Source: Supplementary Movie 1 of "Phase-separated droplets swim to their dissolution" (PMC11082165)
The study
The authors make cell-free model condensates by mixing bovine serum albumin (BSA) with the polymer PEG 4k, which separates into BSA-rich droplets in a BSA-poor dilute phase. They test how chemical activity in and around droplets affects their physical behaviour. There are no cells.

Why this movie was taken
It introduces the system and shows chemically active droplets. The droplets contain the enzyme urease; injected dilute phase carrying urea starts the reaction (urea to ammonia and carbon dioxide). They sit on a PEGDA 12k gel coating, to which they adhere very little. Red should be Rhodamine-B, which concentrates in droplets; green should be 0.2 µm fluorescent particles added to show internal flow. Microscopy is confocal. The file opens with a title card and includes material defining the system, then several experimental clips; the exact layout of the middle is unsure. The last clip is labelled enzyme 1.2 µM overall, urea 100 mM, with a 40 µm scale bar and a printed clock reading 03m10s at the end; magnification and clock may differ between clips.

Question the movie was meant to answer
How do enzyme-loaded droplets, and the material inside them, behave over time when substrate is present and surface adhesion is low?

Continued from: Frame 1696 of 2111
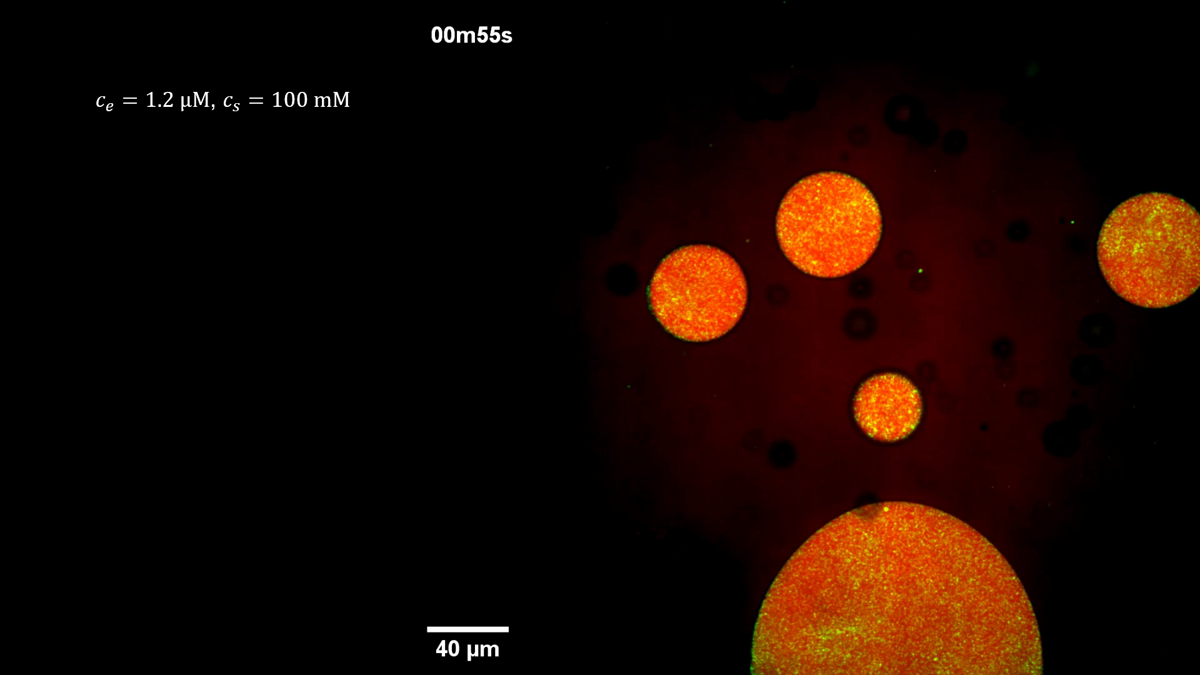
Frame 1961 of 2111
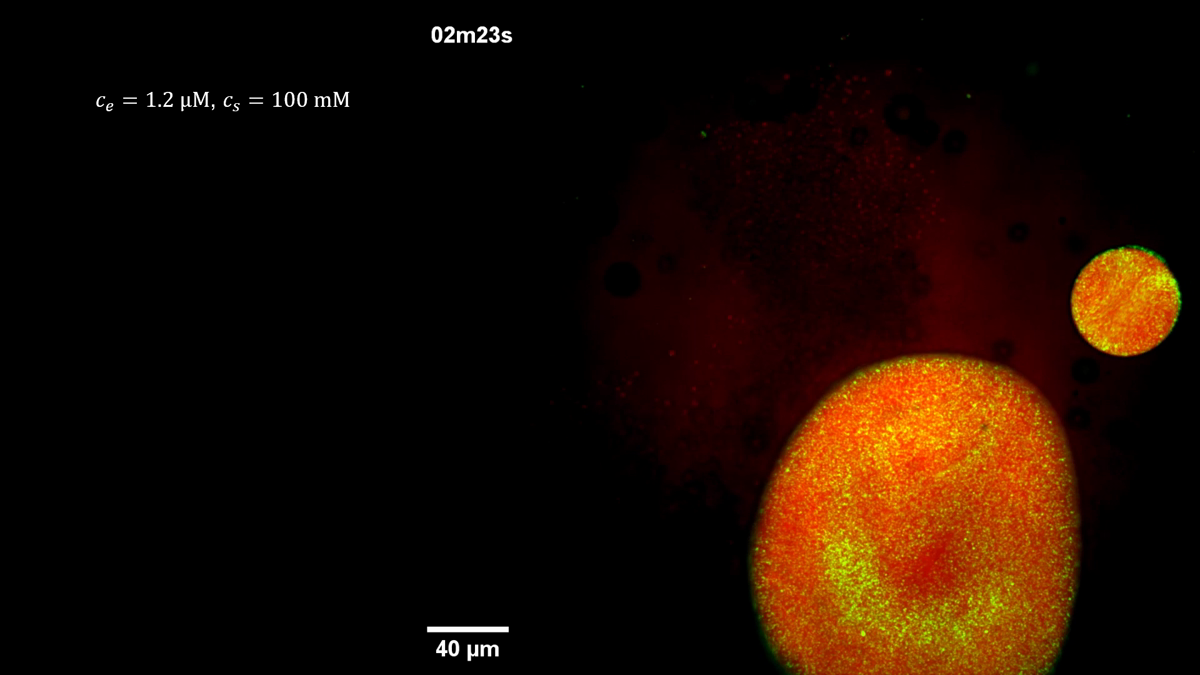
The merged body is being pulled into a point by its neighbours, so the attraction now rivals interfacial tension. By 1m09s its front has advanced about 21 µm and tapered toward the 35 µm droplet before any visible contact, though an unseen fusion could contribute. The two touch at 1m11s and join through a neck by 1m13s, and the tip rounds slowly afterwards. In similar urease droplets tension roughly halves as pH rises past 8 (PMC8560906), which would make such pointing easier.

The 47 and 52 µm pair fuses at 1m05s into a 63 µm droplet, which swims about 67 µm to the body by 1m39s, accelerating from roughly 1.4 to 3 µm/s. It dents the body across a persistent film before merging at about 1m43s. Small dark gel spots vanish along its path, so it probably sweeps them up.

The front then stalls, yet the particle-rich band opens into a horseshoe around a tracer-poor core, which began as a narrow slit by about 1m21s; this supports recirculation, plausibly Marangoni-driven. The next droplet accelerates inward to about 1.3 µm/s, streaked along its path.

In the wake, the dilute phase dims in Rhodamine-B as specks multiply, consistent with recondensation, although specks could also block light. The approaching droplet's roughly 5% narrowing only hints at dissolution.

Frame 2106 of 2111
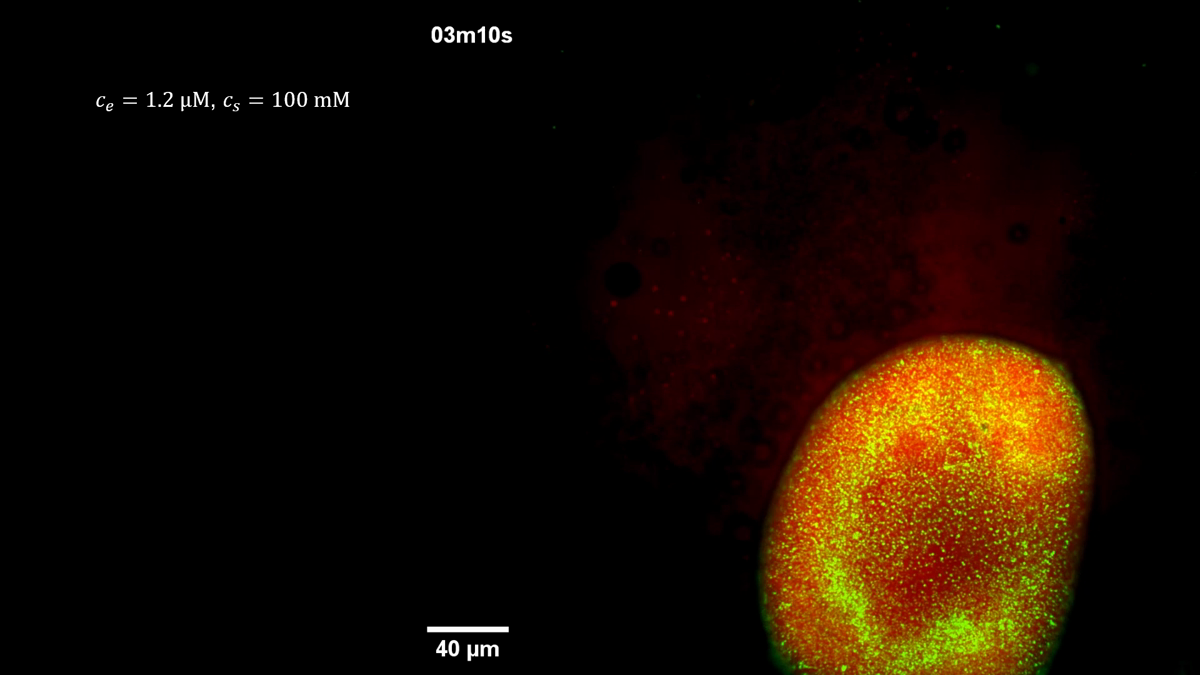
The merged body captures its last visible neighbour, with attraction and interfacial tension acting in turn. The 53 µm droplet accelerates from about 2 to 3 µm/s and carries streaked tracers along its path. By 2m38s the body's facing shoulder has reached out roughly 15 µm to cup it across a dark film. By about 2m42s one outline encloses both, so they have probably fused, but a particle-rich seam keeps the newcomer's liquid distinct. That seam breaks up and fades by 3m10s as the outline smooths, showing that shape relaxes faster than contents mix.

The tracer-poor core meanwhile widens, so recirculation may be carrying particles outward. Rhodamine-B in the core falls by about 17% from 2m23s to 3m10s, but liquid near the front dims by a similar share, so bleaching or a focus change could explain the loss; it is not firm evidence that BSA is thinning in the core.

In the wake, many specks fade while dark mottling grows, so some have perhaps settled onto the gel rather than dissolved. The body stays about 163 µm wide but is cropped, and the newcomer never clearly shrinks before fusing. This clip therefore demonstrates swimming and fusion, not dissolution.

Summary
BSA and PEG separate into liquid, protein-rich droplets that hold urease and sit almost unattached on a gel. Urease turns urea into ammonia and carbon dioxide, and the pH map of a separate droplet shows an alkaline halo, about pH 8.1 falling to 7.8 within roughly 10 µm. Uneven products around a droplet probably create interfacial tension differences that drive flow and swimming. Tension was not measured here, but in similar urease droplets it falls from about 40 to 23 µN/m as pH rises from 7.6 to 8.2 and is lower on the side facing a neighbour; bulk diffusiophoretic flow may also act (PMC8560906).

In clip one, five droplets fused within 15 s. Neighbours then attracted across gaps of up to about 77 µm, leaving a body over 200 µm wide by 2m41s. In clip two, one droplet swam at 1 to 2 µm/s and grew by fusion from about 82 to 99 µm by 3m15s. In clip three, most of a crowded group merged within 45 s, and late arrivals accelerated to about 3 µm/s before the last fusion, around 2m42s. Outlines usually rounded within seconds, although the largest bodies stayed misshapen. Contents mixed more slowly.

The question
The movie answers partly. With urea present and little adhesion, droplets swim toward one another, speed up as they near and fuse, while nearby small droplets and gel spots stay put, excluding bulk drift (frames 501–921, 1301–1521, 1691–2106). Their particles streak along the approach axis and form changing patches and bands, which supports internal flow, though translation blur and fusion stirring contribute. The pH map (frame 926) supplies a plausible cue. No clip here lacks enzyme or urea. The paper's companion movies help: tracers in passive droplets stay almost frozen in a urea gradient but form clear bands in sodium hydroxide and weaker ones in ammonia, and passive droplets swim and dissolve in strong gradients of either base. Dissolution is only hinted at here. Fused sizes match or exceed predicted volumes, but isolated droplets in clip two narrow steadily by about 8% by 3m04s while the large droplet's section stays nearly steady between fusions, which a focus drift would not easily produce. A companion movie with half the enzyme shows it plainly, a large droplet falling from about 97 to 81 µm across over some six and a half minutes.

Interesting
1. Dye-rich, apparently tracer-free specks multiply behind swimming droplets (frame 1521). BSA probably recondenses where the alkaline halo has passed; a companion movie's caption says new droplets condense in the wake, though shed fragments are not excluded here. Labelled BSA with simultaneous pH imaging, repeated in strong buffer, would test this.

2. The largest body in clip three develops a core poor in tracers (frames 1961–2106), and a similar core appears in a single active droplet in a companion movie. Recirculation may carry particles outward. I am confident about the particles, but the core and front lose Rhodamine-B by similar shares, so the dye does not show that BSA thins. Confocal stacks, particle tracking and a second protein label could settle it.

3. Large droplets press, flatten or stretch toward neighbours before fusing, often across a persistent film (frames 751, 921, 1961, 2106). Attraction may rival tension that the alkaline product has lowered. Deformation is clear; lowered tension fits earlier measurements but was not measured here, and gravity probably also flattens the largest bodies. Measuring tension against pH and urea, and fusing passive droplets of equal size, would test it.

